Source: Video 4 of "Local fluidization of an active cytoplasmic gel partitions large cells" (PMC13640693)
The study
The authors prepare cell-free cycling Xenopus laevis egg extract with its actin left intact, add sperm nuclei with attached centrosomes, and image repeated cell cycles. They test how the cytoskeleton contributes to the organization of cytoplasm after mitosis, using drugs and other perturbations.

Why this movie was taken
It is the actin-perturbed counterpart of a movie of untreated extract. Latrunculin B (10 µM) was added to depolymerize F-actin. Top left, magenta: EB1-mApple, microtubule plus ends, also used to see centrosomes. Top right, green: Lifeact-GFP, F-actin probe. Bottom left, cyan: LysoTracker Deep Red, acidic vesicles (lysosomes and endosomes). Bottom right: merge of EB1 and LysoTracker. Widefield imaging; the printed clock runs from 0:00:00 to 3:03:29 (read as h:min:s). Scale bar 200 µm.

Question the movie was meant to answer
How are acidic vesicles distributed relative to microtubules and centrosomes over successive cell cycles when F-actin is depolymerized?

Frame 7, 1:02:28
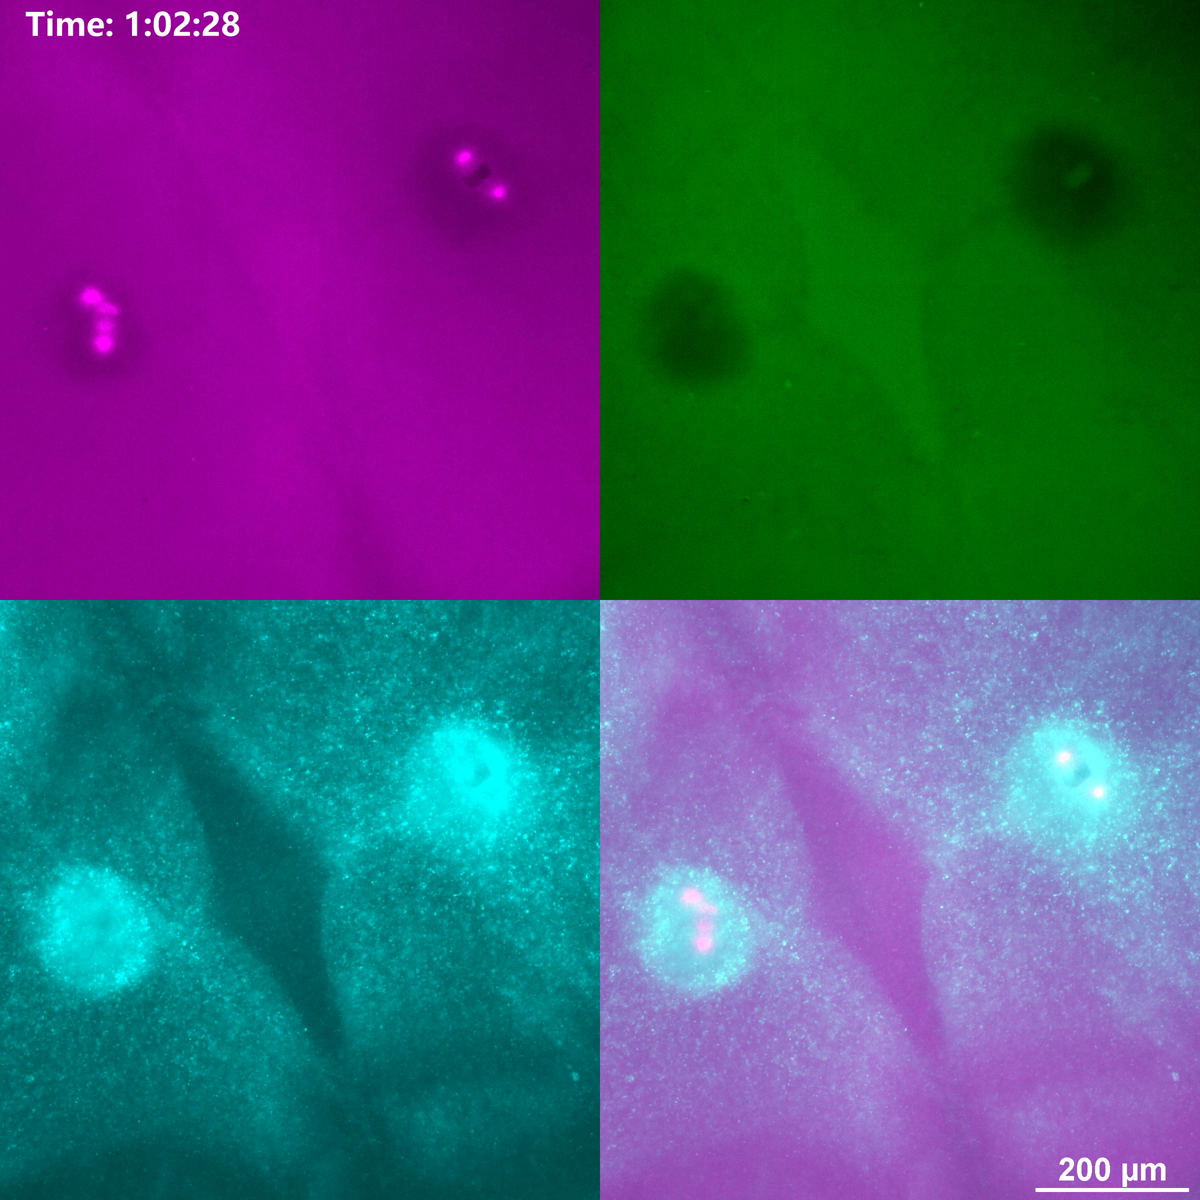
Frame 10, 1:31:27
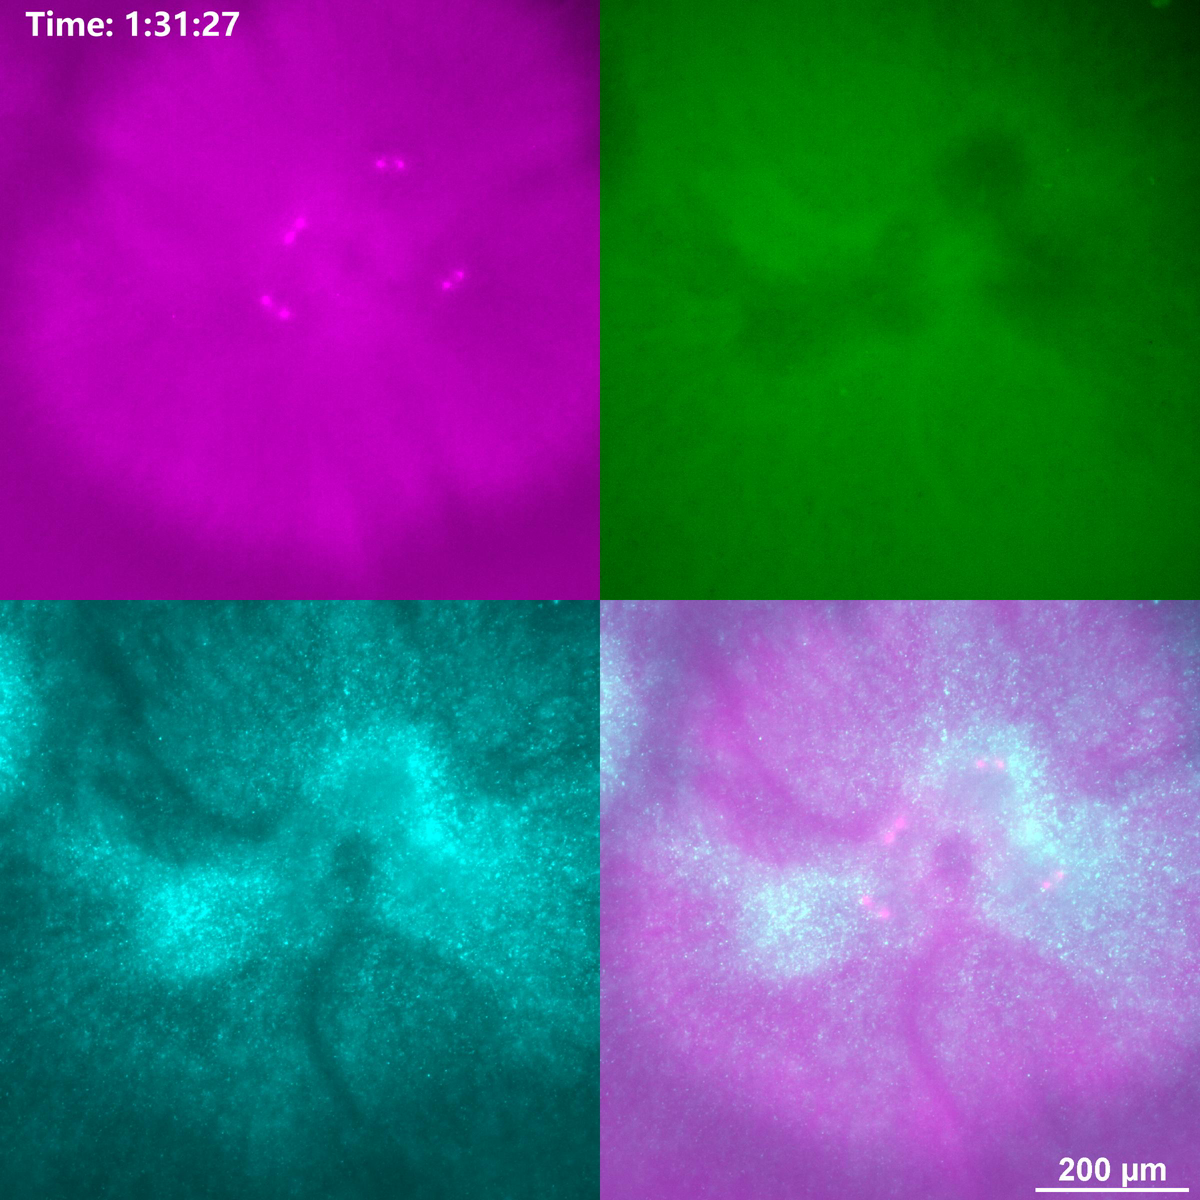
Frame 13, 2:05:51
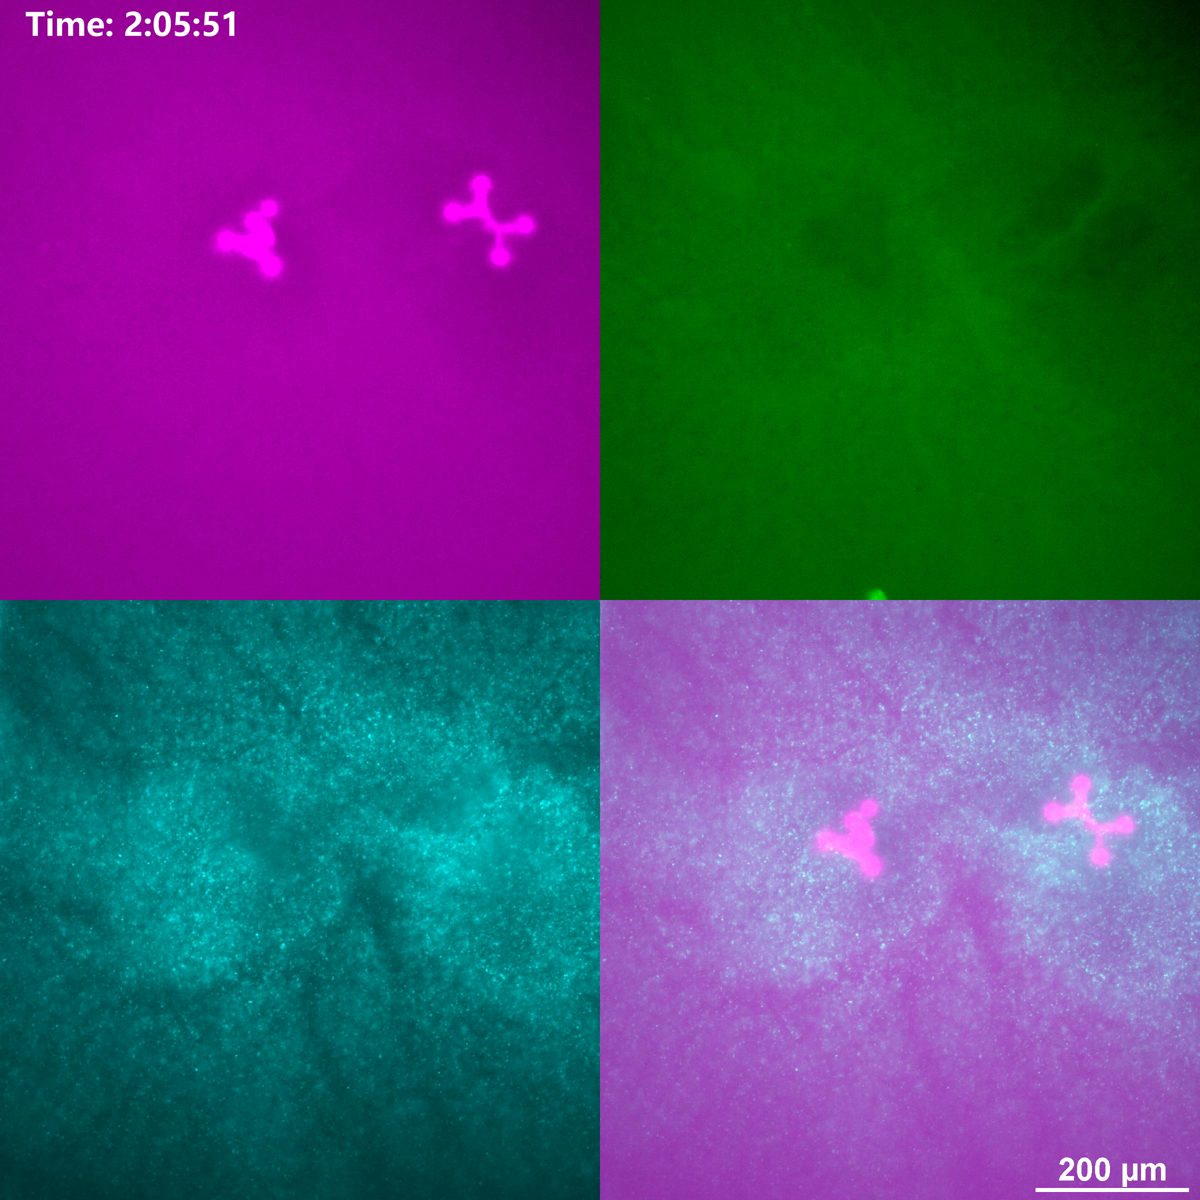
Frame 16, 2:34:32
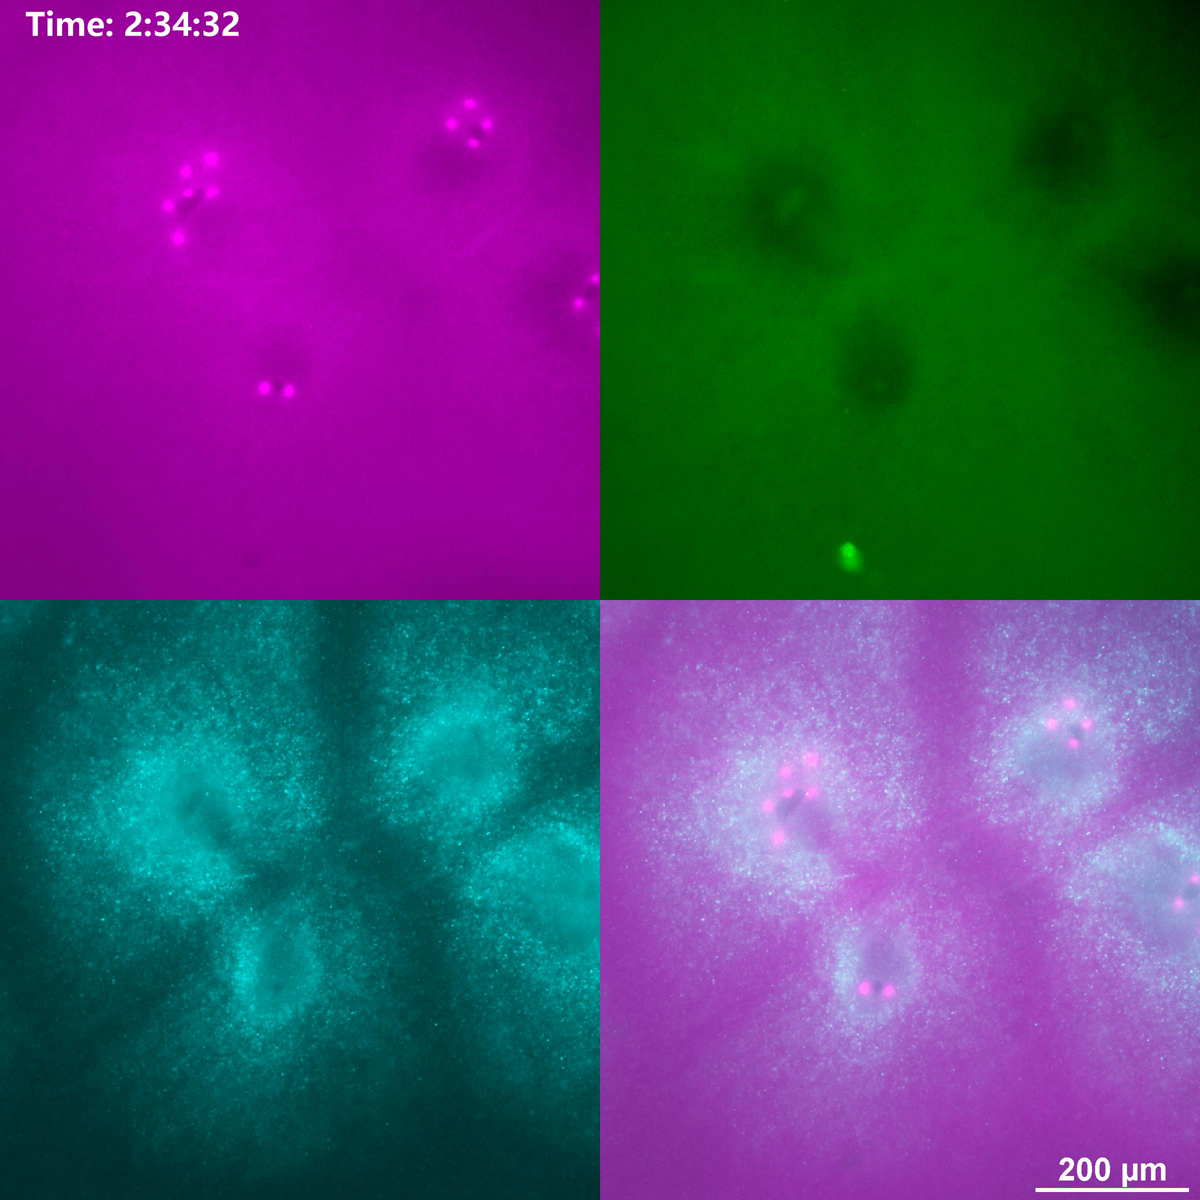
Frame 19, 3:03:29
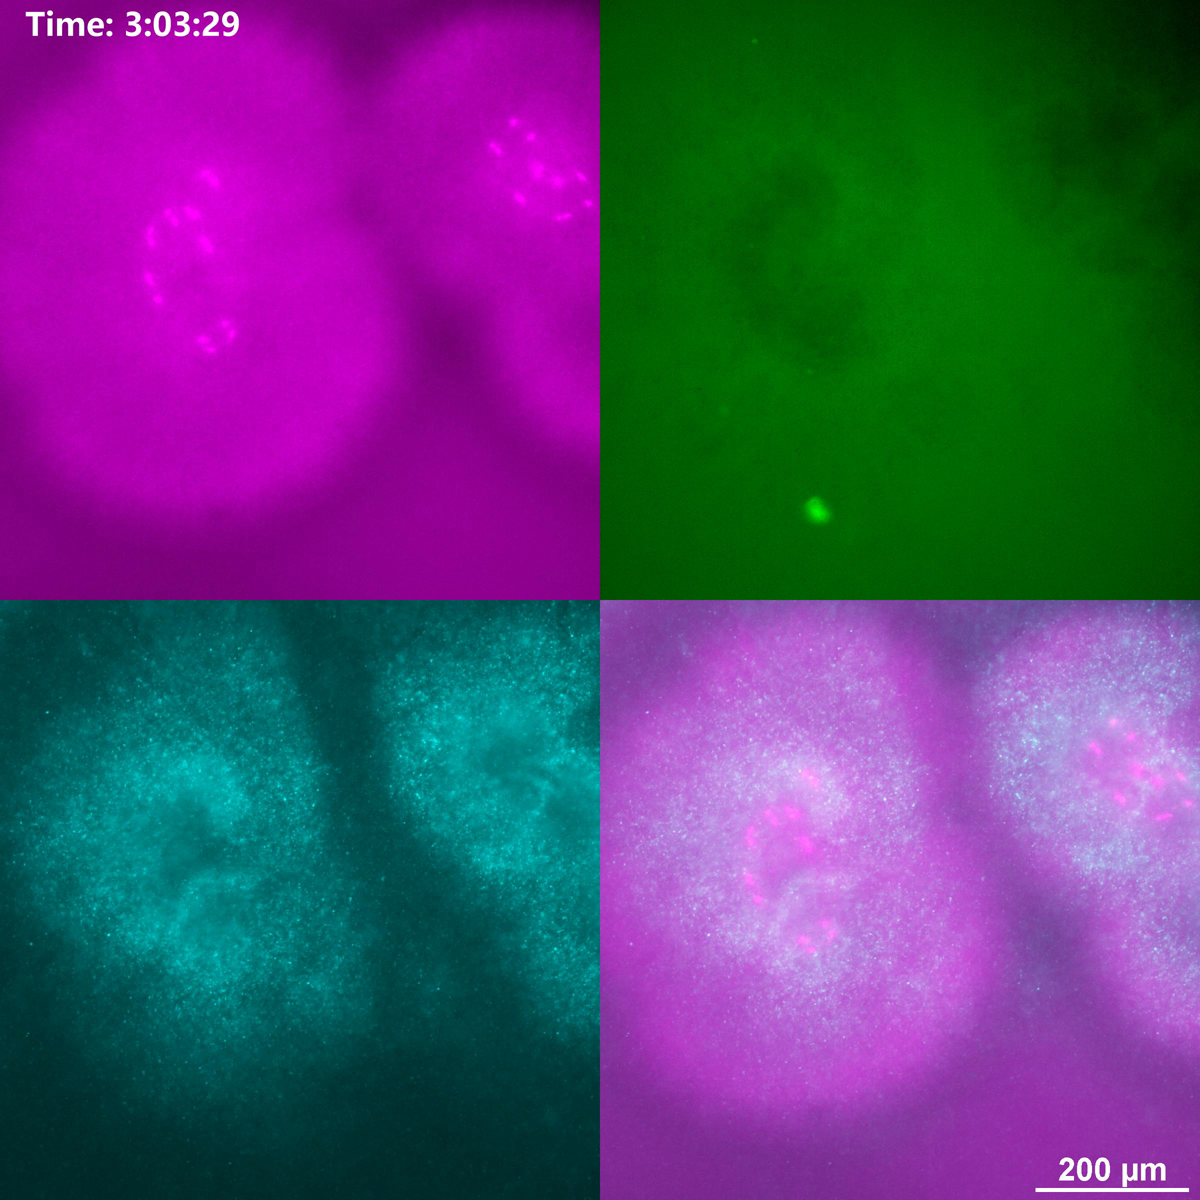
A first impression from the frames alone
Merging follows lineage, not nearest distance: sisters re-converge at each mitosis. In frame 12 the far-upper nucleus is about 185 µm from the near-upper one but about 370 µm from the other far nucleus. In frame 13 it shares an array with the distant one, and both arrays sit near the midpoints of those pairs. The frame 8-10 layout suggests each merged pair came from one earlier spindle. The first two sisters converged in frames 7-8, and the 6+2 and 4+4 groups re-merged with their own array partners in frames 16-19. A pull that depends only on distance would not choose the farther partner. Sisters may stay linked by midzone microtubule bundles or by continuous cytoplasm, while the non-sister interface blocks coupling. Sister identity is inferred from frames 10-15 min apart.

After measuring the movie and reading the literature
Actin-free frog extract: sister nuclei fall back together
In one field of frog egg extract without actin filaments, sister nuclei came back together in all five sister pairs that could be followed, but only one of those pairs was a case where a nearer cousin was passed over.

The tests that the claim most needs could not be run: dense tracking, a DNA or midzone label, and other actin-free fields. One that could be run, cytoplasmic continuity between sisters, came out mixed.

After mitosis in a large embryo the daughter nuclei must stay apart. The paper shows this needs F-actin; without it daughters often fall back together and form a multipolar spindle, which it calls Collapse. The question is whether the partners are sisters rather than nearest neighbours.

What is seen: sisters re-converge in 5 of 5 pairs over three mitoses, with shared arrays in 4 of 4 pairs in the last two. Only 1 of 5 pairs tests lineage against distance. At 1:56 nucleus A is 186 µm from B and 373 µm from D, while B and C are 153 µm apart. Ten minutes later two arrays fit A+D and B+C (49 µm error) far better than the other pairings (202 and 340 µm). Lineage is inferred by least displacement; breaking sister pairs costs at least twice as much from frame 9 to 12. Round 2 had only two nuclei, and in round 4 sisters were nearest.

Does this exclude distance? It excludes 'each goes to its nearest' for A, though 3 of 4 nuclei did join their nearest neighbour. Simulated pairwise attraction also fails: the best of five force laws ends 112 µm from the observed positions. But A+D with B+C is also the pairing of smallest total distance (526 against 615 and 736 µm), and the simulation has no bulk flow, which the paper says is frequent here.

The proposed cause is untested and only half fits. A-D is the best vesicle-connected pair in frames 10-12, but sisters B-C are no better connected than non-sisters A-B in any of these frames, and worse in two. On a straight line in frame 12, A-D crosses a deeper gap than A-B. The first-division interface does lie between the pairs, and a dark zone later separates the arrays.

Two untreated movies show no re-convergence in the divisions examined: sisters about 250 µm apart enter mitosis as separate spindles.

The source paper already reports sister collapse and cites this video. I read its text and legends but could open no figure. Aster invasion (PMC12979205) is another route to fusion, mainly in interphase. What remains new is one nucleus passing over a nearer cousin. I commit to ordinary Collapse within two existing territories (55%); a lineage rule is possible but rests on one event.

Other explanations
(1) Physical sister link or continuous sister cytoplasm (about 20%). For: A-D is the best vesicle-connected pair along any path in frames 10-12 (bottleneck 222, 181, 166; sigma 3). Against: the other sisters, B-C, are worse connected (161, 139, 132) than the non-sisters A-B (161, 170, 152) in 2 of 3 frames and equal in the third; so continuity predicts 1 of 2 sister pairs. On the straight line at frame 12, A-D is more depleted (min 115) than A-B (min 148). No midzone or DNA marker; untested by cutting. (2) Bulk flow sorting nuclei into two basins (about 20%). For: the paper reports frequent large-scale flows with LatB; unequal 313 and 83 µm moves in frames 7-8. Untested: 10-min sampling. (3) Aster invasion by unequal asters (PMC12979205; under 5%): known in interphase; here the move falls between late interphase and mitosis. (4) Misassigned lineage (under 5%): sister-breaking costs at least twice as much from frame 9 to 12.

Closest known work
Nearest: PMC13640693 (opened, source): same collapse of daughters into multipolar spindles without F-actin. Left as new: only that, in one event, A joined its sister at 373 µm rather than a cousin at 186 µm. PMC12979205 (opened, passages): compartments in Xenopus extract prepared with cytochalasin fuse by aster invasion set by aster mass difference and cycle time, with dynein relocating nuclei; differs in being mainly interphase-arrested and not sorted by lineage in the passages read. PMC10627822 (opened, passages): sister and non-sister centrosomes in enucleated C. elegans embryos both space apart; concerns repulsion, not merging. PMC7759381 (abstract only). The source's reference 22, which it says shows similar defects, was not identified or opened.

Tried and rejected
Alternative identities, frames 8-12. Global drift (blind to local flow). Distance-only pull: net-force direction fits C and D, not A (cosine 0.58 to 0.22), and simulation misses frame 13 under all five force laws. Vesicle continuity as the rule: fits A-D, fails for B-C; the same measure on the plain first midplane of frames 4-6 finds a gap (144, 120, 108 with ends 253-255), so it can detect one. LysoTracker values are display-scaled, saturated in early frames and fading, hence relative. Rounds 2 and 4 as extra tests of lineage over distance: do not discriminate. Control: in media-3 one sister pair stays 254 µm (frame 17) to 250 µm (frame 21) apart, and next-cycle sisters at about 183-220 µm form separate spindles (my calculation from spot coordinates; views). Not run: dense tracking, DNA or midzone labels, cutting, more fields.

